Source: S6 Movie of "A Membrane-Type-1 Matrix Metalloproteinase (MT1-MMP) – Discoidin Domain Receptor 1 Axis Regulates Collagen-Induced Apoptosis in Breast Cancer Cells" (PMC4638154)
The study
The authors embed human breast adenocarcinoma MCF-7 cells in 3D gels of rat tail type I collagen (2 mg/ml), a model of the stroma met by invading carcinoma cells, and use gene expression profiling, drug inhibitors and imaging to study how the cells respond to this matrix.

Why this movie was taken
It belongs to the inhibitor tests. The cells are treated with PP2, an inhibitor of Src family kinases that can also hit some other tyrosine kinases (5 µM in the methods; the caption gives no dose). S5 Movie is the matching DMSO vehicle control. Single panel, transmitted light (20x DIC objective), grey levels only, no fluorescent marker; blurred cells lie outside the focal plane in the gel. The caption states one image every 10 min for 16 h at 37°C, 5% CO2; the file holds more distinct frames than this predicts, so exact timing is unsure. No clock or scale bar is visible in the first and last frames.

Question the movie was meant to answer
How do the shape, surface and movement of collagen-embedded MCF-7 cells behave over time in the presence of PP2?

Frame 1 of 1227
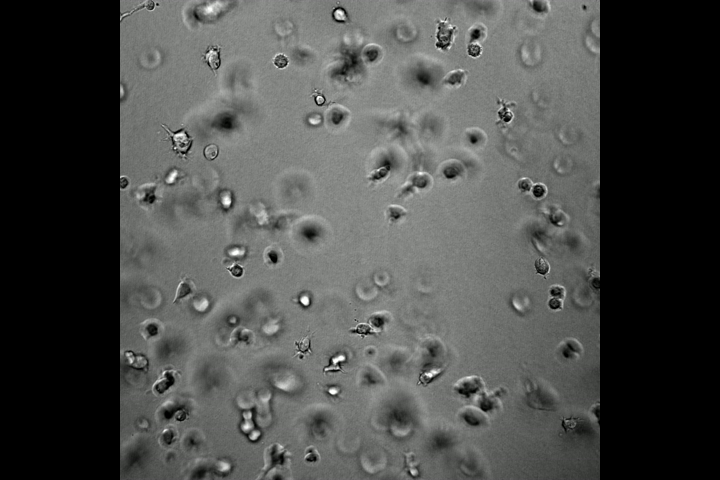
MCF-7 cells, a weakly invasive epithelial breast cancer line, are held singly and in small groups throughout a collagen I gel, so each cell can meet fibres on every side. In other work, such cells grip collagen through integrins such as α2β1 and also sense it through the receptor kinase DDR1. Src family kinases act downstream, working with FAK and substrates such as p130Cas and cortactin to turn over adhesions and drive actin-based protrusion, while actomyosin pulls on the fibres or squeezes the cortex into blebs. PP2 should weaken the Src branch, so the film asks which surface activity and movement persist without it; off-target kinase inhibition remains possible.

At the start, the population is mixed. Many cells are compact and round, some paired or clustered, whereas others carry short spikes around much of their surface, and a few have a tapered end or longer, branched processes. The spiky cells have probably already engaged the matrix, so protrusions are present in the PP2 condition at this point, though they could predate the drug's full effect. Few cells look strongly elongated along one axis, which suggests little established polarity. A still frame cannot show whether the spikes are extending, retracting or stable, nor whether rounded cells are resting, dividing or dying.

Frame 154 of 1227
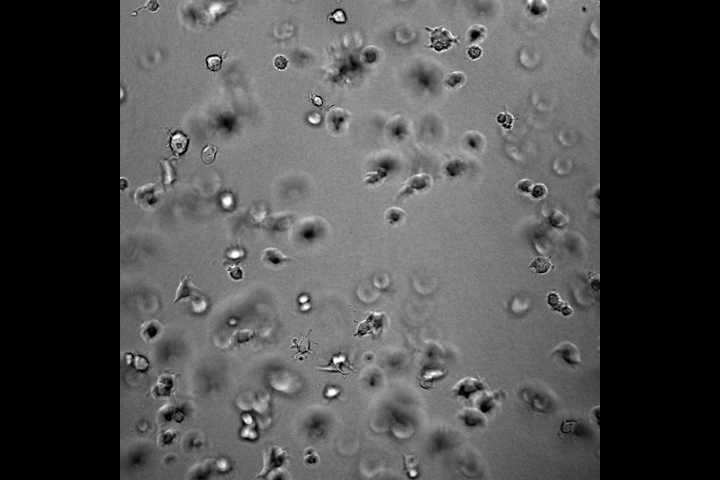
PP2 has not frozen the cell surface: these MCF-7 cells keep extending and withdrawing protrusions, yet most stay where they were. The large spiny cell near the upper edge changes from a compact, elongated body to a broader one with longer spikes. In the centre, one cell draws out a long tapered process while its branched neighbour lengthens thin arms, and a rounded cell left of centre grows a pointed tip late in the interval. Other cells go the opposite way: one loses its tail and rounds up, and at the upper left corner another's long process shortens to a bulb-tipped stalk.

Actin assembly and adhesion therefore remain active, probably through integrin signalling that escapes the drug or does not need Src. Protrusion without much travel is not evidence of a PP2 effect: cells in the matching DMSO film travel just as little, so it probably reflects weakly motile MCF-7 cells in this gel. Below centre, one bright, rounded cell becomes two touching bodies between images 10 min apart, probably by division, though no mitotic figure is resolved and a hidden partner turning into view is possible.

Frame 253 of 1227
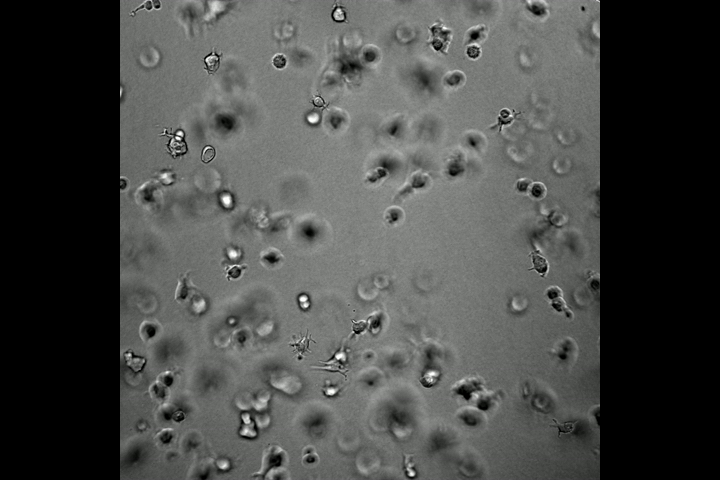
These MCF-7 cells keep remodelling their surface under PP2, but protrusions turn over faster than most cells settle on a direction. The large spiny cell near the upper edge pulls in its long spikes, becomes an oval body, then turns irregular and spiky again. The tapered cell left of centre withdraws its tip, briefly pushes out in a new direction and ends compact. The upper-right cell gains branched arms late, while the branched cell near the centre rearranges its arms without moving.

At least one cell probably divides. At the upper left corner, the cell with the bulb-tipped stalk finishes withdrawing it, leaves the bulb behind and stays round for about 50 min. Within the next 10 min it resolves into two similar bodies, and one sends a thin process back to the abandoned bulb. This sequence fits mitotic rounding and cytokinesis, though no chromosomes are resolved and the field edge cuts the cell.

The spiny cell at left develops a smooth bulge at one end over about 50 min and keeps it, longer than an ordinary bleb lasts; a neighbour sliding out from behind it is as likely as budding. At lower left, a lumpy body resolves into two rounded ones; overlapping cells moving apart is as plausible as division.

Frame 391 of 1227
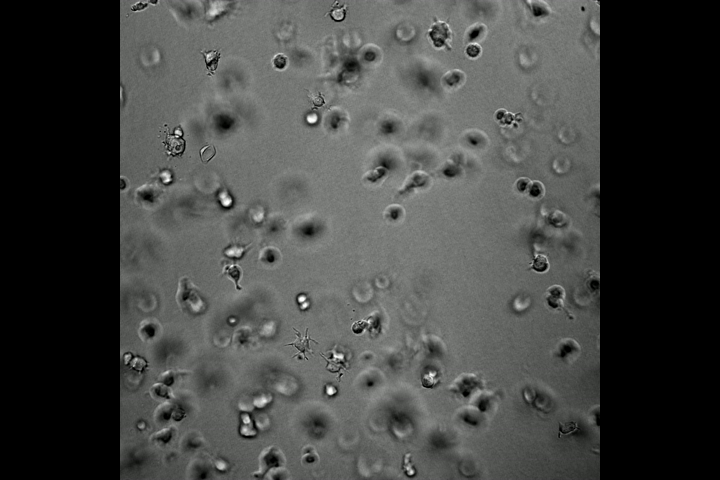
Retraction now outpaces extension in several MCF-7 cells, though protrusion has not stopped. The branched cell near the centre holds its arms at first, then loses the upper one midway and draws in the side arm, ending as a ruffled body with short spikes. Its star-shaped neighbour keeps its fine arms, so PP2 does not impose one fate. Left of centre, a compact cell grows a bulb-tipped tail, while the small cell touching a partner above the branched cell rounds up, sends out spikes again and re-rounds. At the upper left corner, one of the two recently separated bodies elongates along its thin process until it reaches the abandoned bulb, so an old process path can guide a new extension.

Arms that last and then collapse suggest matrix adhesions that fail under actomyosin tension. The spiny cell at left ends with beads where its branched arm had been, probably remnants of a retracted or broken process. Late on, the armed cell at upper right shortens its arms into rounded lobes beside a smooth, round body it has touched since early in the film. Blebbing and early apoptosis both fit: in other work, MCF-7 cells in 3D collagen I bleb and die through a DDR1-dependent pathway (PMC8727774).

The bulge on the left spiny cell persists throughout, favouring a neighbouring cell over a short-lived bleb.

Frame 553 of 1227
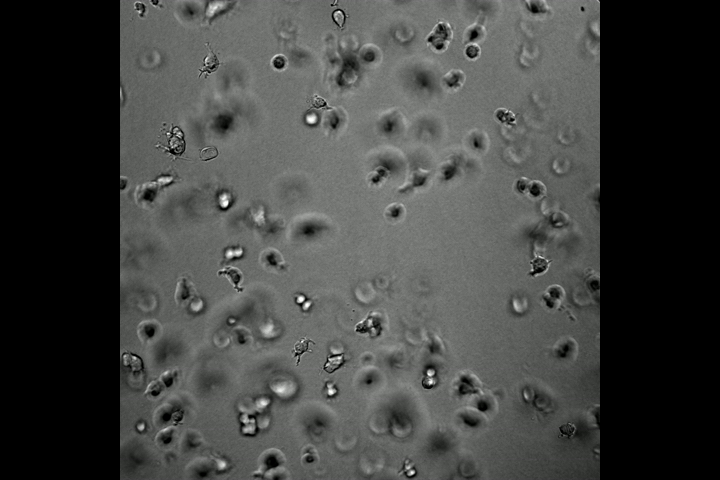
The star-shaped MCF-7 cell, which had outlasted its branched neighbour's collapse, now folds too. It holds its fine arms through most of the interval, then rapidly reduces them to a few forked or thickened ones and ends as a small body with short branches. Long-lived arms thus remain reversible under PP2. A shift from adhesion to actomyosin tension would explain the abrupt loss, though reduced actin support could too. Its neighbour stays compact and angular.

Protrusion continues elsewhere. The cell left of centre withdraws its bulb-tipped tail early, then ends curved with a process at each end. A nearby round cell grows a blunt projection, and a cell at the upper edge first smooths into a rounded form, then tapers into a thin process. These reversals occur with little net travel, so remodelling still isn't becoming sustained migration.

The lobed cell at upper right draws its lobes together and bears short points, which favours reversible blebbing over the early apoptosis considered earlier, without excluding damage.

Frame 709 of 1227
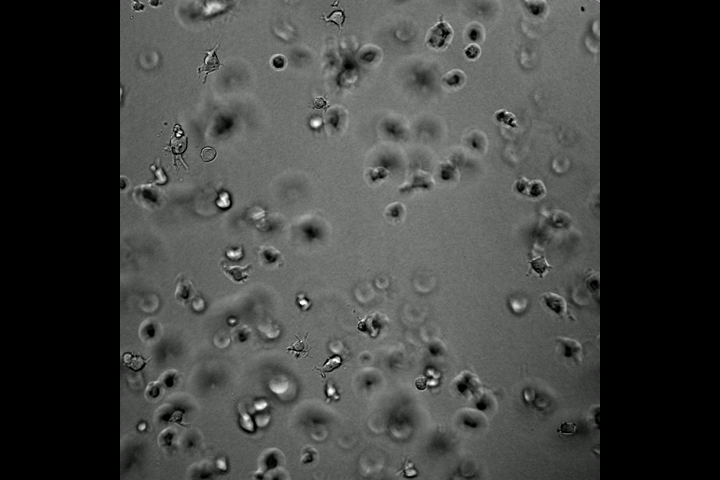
The star-shaped MCF-7 cell shows that arm collapse under PP2 is a reversible phase, not a lasting failure of protrusion. It first shrinks to a compact body with a short tapered tip, then sprouts short spikes on all sides and lengthens them into a new star of fine arms without leaving its place. Actin assembly and matrix contact can evidently be rebuilt; cycles of adhesion, actomyosin pulling and release probably underlie this, though tension isn't visible here.

Its formerly compact neighbour instead narrows into a spindle with a forked process at one end, held through the later part of the interval. This is some local polarity, but still with little travel. The teardrop cell at the upper edge grows several points, and the spiny cell at left exchanges side arms for leg-like processes. Beads beside that cell stay behind, supporting left-over process fragments.

The lobed cell at upper right bulges again, then smooths and regains a spike, further favouring reversible blebbing over apoptosis.

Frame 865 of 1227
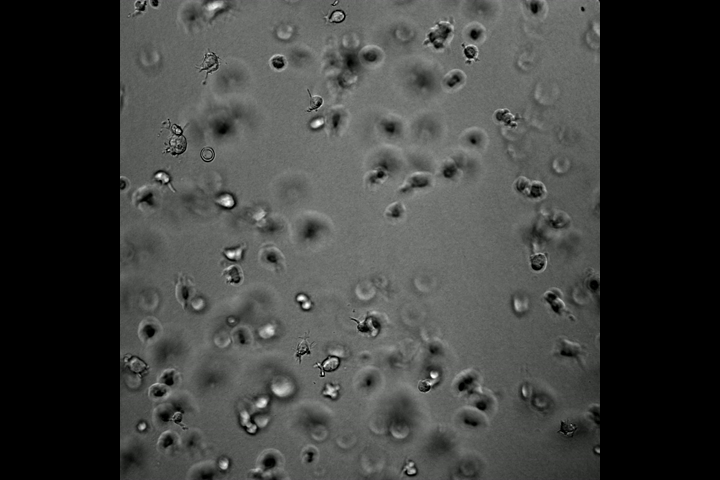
The MCF-7 cells keep exchanging spread and rounded states under PP2, each on its own schedule. The multi-pointed cell left of centre draws in its arms by mid-interval, stays a compact oval, then roughens again at the end. The spiky cell at the right margin also rounds up, while a smooth round cell near the upper edge, unchanged for hours, sprouts short points late. Adhesion and contractility are therefore probably balanced cell by cell, rather than pushed one way by the drug.

The star-shaped cell's neighbour keeps its forked process at the same end even as its body becomes oval, so local polarity can last without travel.

The large cell near the upper edge smooths, then becomes knobbly all over with a short spike, a cycle that fits blebbing or ruffling. The bulge on the left spiny cell now appears to bear its own thin processes, strengthening the neighbouring-cell reading.

The bright pair below centre, two touching bodies since early in the film, ruffles into one irregular mass and then shows two rounded bodies again. This is reshaping or turning of an existing pair, not a new division.

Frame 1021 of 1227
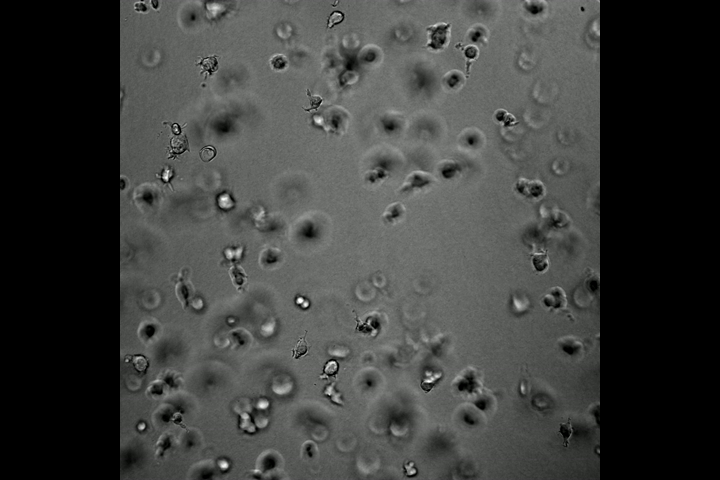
Local polarity in these PP2-treated MCF-7 cells proves reversible. The star-shaped cell's neighbour, which had kept a forked process at one end, shortens it by degrees and ends as a compact oval with small points. The star-shaped cell narrows, spreads its spikes again, then tapers toward one long process. Meanwhile, the multi-pointed cell left of centre briefly regains arms, then elongates and stays so, and the small round cell near the upper edge extends a thin, beaded process that keeps lengthening. Polarity is thus gained and lost cell by cell, still with little travel, probably because adhesion and contractility never stabilise one front.

The spiny cell at the upper left holds a long tail that ends on a bead already present when the interval begins. It pulls the tail in, reaches toward the bead again and withdraws, while the bead stays put. The bead is probably membrane left at a firm matrix attachment, so some attachments outlast repeated pulling under PP2.

The large knobbly cell near the upper edge flattens its lobes into an angular body with short points, again favouring reversible surface remodelling over apoptosis. The bright pair stays in contact.

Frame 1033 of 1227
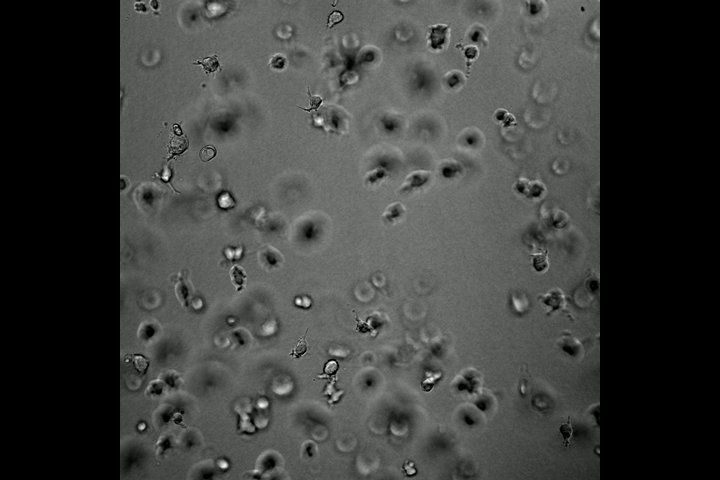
These MCF-7 cells can still build protrusions within about 10 min under PP2. The small bright cell below the left spiny cell draws in its side points, lengthens the process it already held on its far side, and pushes a tapered tip toward the spiny cell. The spiny cell loses most of its side spikes but extends a leg toward this neighbour, so the two now nearly meet or overlap. A shared collagen track or mutual pulling could align them, though neither fibres nor contact is resolved.

The lobed right-hand cell spreads into a spiky body, while the spiny cell at the upper left puts out a spike in a new direction, leaving its earlier bead in place. Actin assembly thus quickly restarts after retraction, without visible travel.

The bulge on the left spiny cell loses its thin process, which suggests retraction or breakage. The bright pair below centre stays joined but turns and becomes unequal; this alone does not establish division.

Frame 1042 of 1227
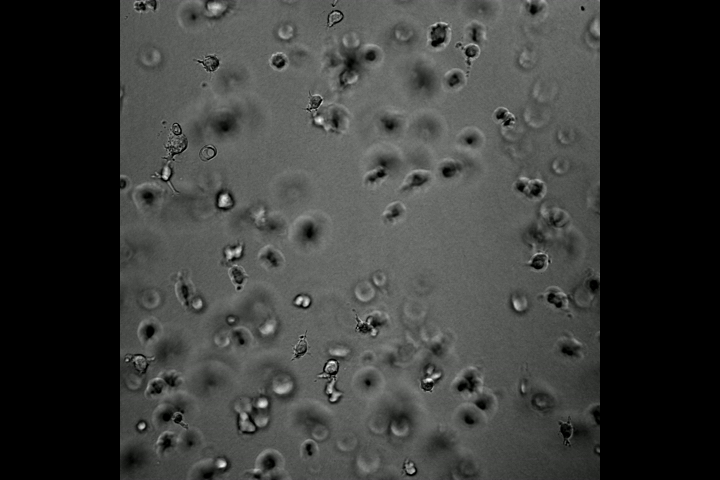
Retraction is local in these PP2-treated MCF-7 cells, and some of the protrusions just rebuilt last only about 10 min. The cell at the right margin, which had recently spread, loses its lower legs and draws into a compact, lobed body; the bead beyond it is older, left along the path of a much earlier bulb-tipped tail. Just above it, a horned cell rounds up and now carries short points at its sides instead. Actomyosin contraction outpulling young adhesions probably explains these losses, while the bead has stayed fixed in the gel for hours.

Other cells extend over the same short interval: the angular cell at the lower left margin pushes out thin side processes. The small bright cell below the left spiny cell keeps its long process, so some attachments persist while others fail.

The bright pair below centre remains joined, its two halves looking more equal again, so their earlier inequality probably reflected turning or tilt. None of these cells visibly travels.

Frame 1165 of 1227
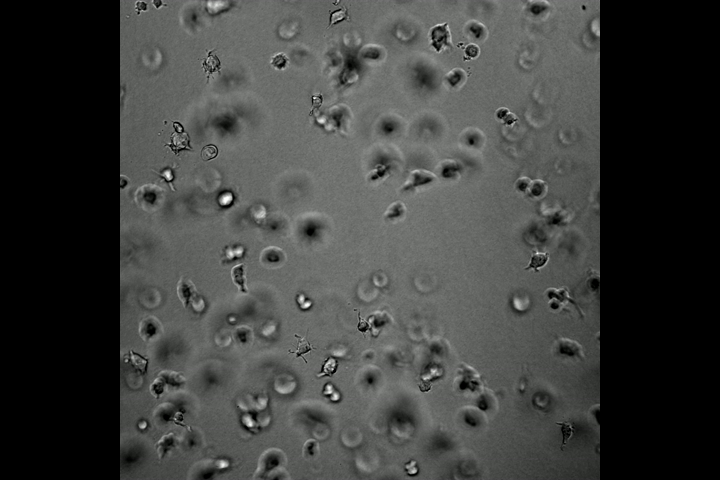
The MCF-7 cells swing back toward protrusion under PP2, several by rebuilding arms after a rounded phase. The multi-pointed cell left of centre first draws in its points and becomes a smooth oval, then roughens on its lower side and elongates into a blunt process there. The star-shaped cell steadily exchanges its two-ended form for thin arms in several directions, its second return to a star. The compact lobed cell at the right margin sends out a long process while its body resolves into several rounded lobes, and the teardrop cell at the upper edge turns angular late. Actin assembly and matrix attachment thus remain renewable near the end of the film, probably through Src-independent signalling or residual kinase activity.

The spiny cell at the upper left sends a new tail to the site of its bead, and the bead is no longer seen afterwards; the cell may have recovered it, or it may have left focus. The left spiny cell ends with short spikes around its lower body instead of its long leg, and a gap now separates it from the small bright cell, so their alignment was temporary. Near the lower centre, a long, bright body contracts into touching rounded lobes; rounding, blebbing and division all remain possible. Cell bodies still show little travel.

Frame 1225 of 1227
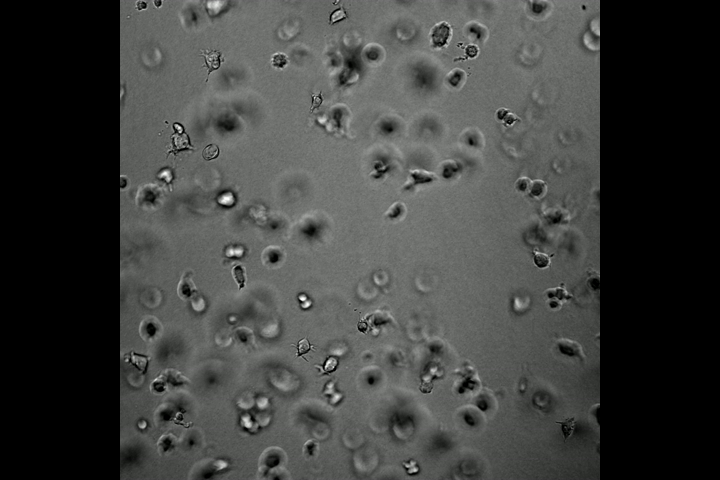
Retraction dominates in several PP2-treated MCF-7 cells as the film closes. The star-shaped cell shortens its arms by mid-interval while its body fills out. The lobed cell at the right margin withdraws its long process, and the spiny cell above it rounds late, keeping short horns. The large cell near the upper edge narrows and pushes out a tail, then withdraws it and ends as an oval within about 20 min. Right of centre, a small cell pulls in its upper arm and leaves a bead at its former tip, beside others that were already there. Actomyosin tension outlasting actin support could explain this.

Extension continues, however: the spiny cell at the upper left keeps a tail, and the small round cell near the upper edge pushes out a new side process. The lower-central lobes become jagged again, favouring reversible reshaping over division, and the bright pair stays joined.

Over the whole film, cells at 5 µM PP2, if that dose applies, cycle between spread and rounded states with little travel: their bodies typically end about a tenth of a cell diameter from where they began. Cells in the DMSO film shift equally little, so this film gives no sign that PP2 limits migration.

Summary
MCF-7 cells in collagen I probably extend actin-driven processes, hold them through matrix adhesions such as integrins, and withdraw them by actomyosin contraction; none of these molecules is imaged. PP2 should weaken the Src-dependent step of adhesion turnover. The file repeats each image about 12 times; its 99 distinct images, 10 min apart, span about 16 h. Frame 391 is therefore about 5.3 h, 709 about 9.5 h and 1033 about 13.8 h.

Round and spiky cells coexist at the start (frame 1). By about 5.3 h, a star-shaped cell carries fine arms while its branched neighbour has collapsed. The star folds by about 7.5 h (553), regrows at the same site by about 9.5 h, and spreads its arms again by about 15.7 h (1165). Its neighbour becomes polarised and holds a forked process at about 11.7 h (865), but is compact by about 13.8 h. One cell at the upper left corner rounds up and resolves into two by 3.5 h (253), probably dividing. Each cell cycles on its own schedule, with protrusion and contraction continuing but rarely becoming travel.

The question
The movie answers the question well for PP2 itself. Cells keep changing shape: they spread, spike, lobe and round up reversibly. The star-shaped cell and its neighbour show this across frames 391, 553, 709, 865 and 1033, and the spiny cell at left stays in place from 1 to 1225 while remodelling its processes. Tracked in-focus bodies end a median of about 0.1 cell diameter from their start, and none moves much more than half a diameter.

The DMSO film gives the same median, about 0.1 diameter, so low travel is not a PP2 effect. DMSO cells also extend and withdraw spikes. By eye, long branched arms look commoner with PP2. A lobed DMSO cell near the upper edge breaks into a cluster of small bodies, resembling apoptosis; I saw no clear equivalent with PP2. This matters because MCF-7 cells in 3D collagen I bleb and die through a pathway blocked by DDR1 kinase inhibitors (PMC8727774). One field per condition, with no pre-drug period, death marker or readout of Src activity, cannot establish either difference.

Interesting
1. Cells leave beads behind. They stay fixed beside the left spiny cell (391 to 1225), along a former tail at the right margin (553 to 1033) and near the small round cell at upper right (1225). They could be torn process fragments, shed blebs, or migrasomes, which grow on retraction fibres but form less readily on collagen I than on fibronectin in rat kidney cells (PMC5674152). Beads also surround DMSO cells, so PP2 is not required. I am fairly sure of the beads, unsure of their identity. Membrane dye with integrin, tetraspanin-4 and annexin V labels would test this.

2. Neighbouring cells cycle independently. One star collapses and regrows while the cell beside it polarises. This suggests that local matrix or internal contractility oscillations, rather than drug level, set the timing. Confidence is moderate. LifeAct and myosin reporters with fibre imaging, plus low-dose blebbistatin, would separate these causes.

3. Some pairs stay together. The pair at right persists from frame 1 to 1225, and the bright pair from before frame 154 onward. E-cadherin adhesion might prevent separation. In kidney epithelial cells, PP2 restored junctional E-cadherin after DDR1 loss but changed little in normal cells (PMC5099905), so a drug effect here is only a guess. Confidence is low, because overlap in depth and incomplete division are possible. Confocal imaging of E-cadherin and nuclei, with a blocking antibody and a DMSO control, would test it.

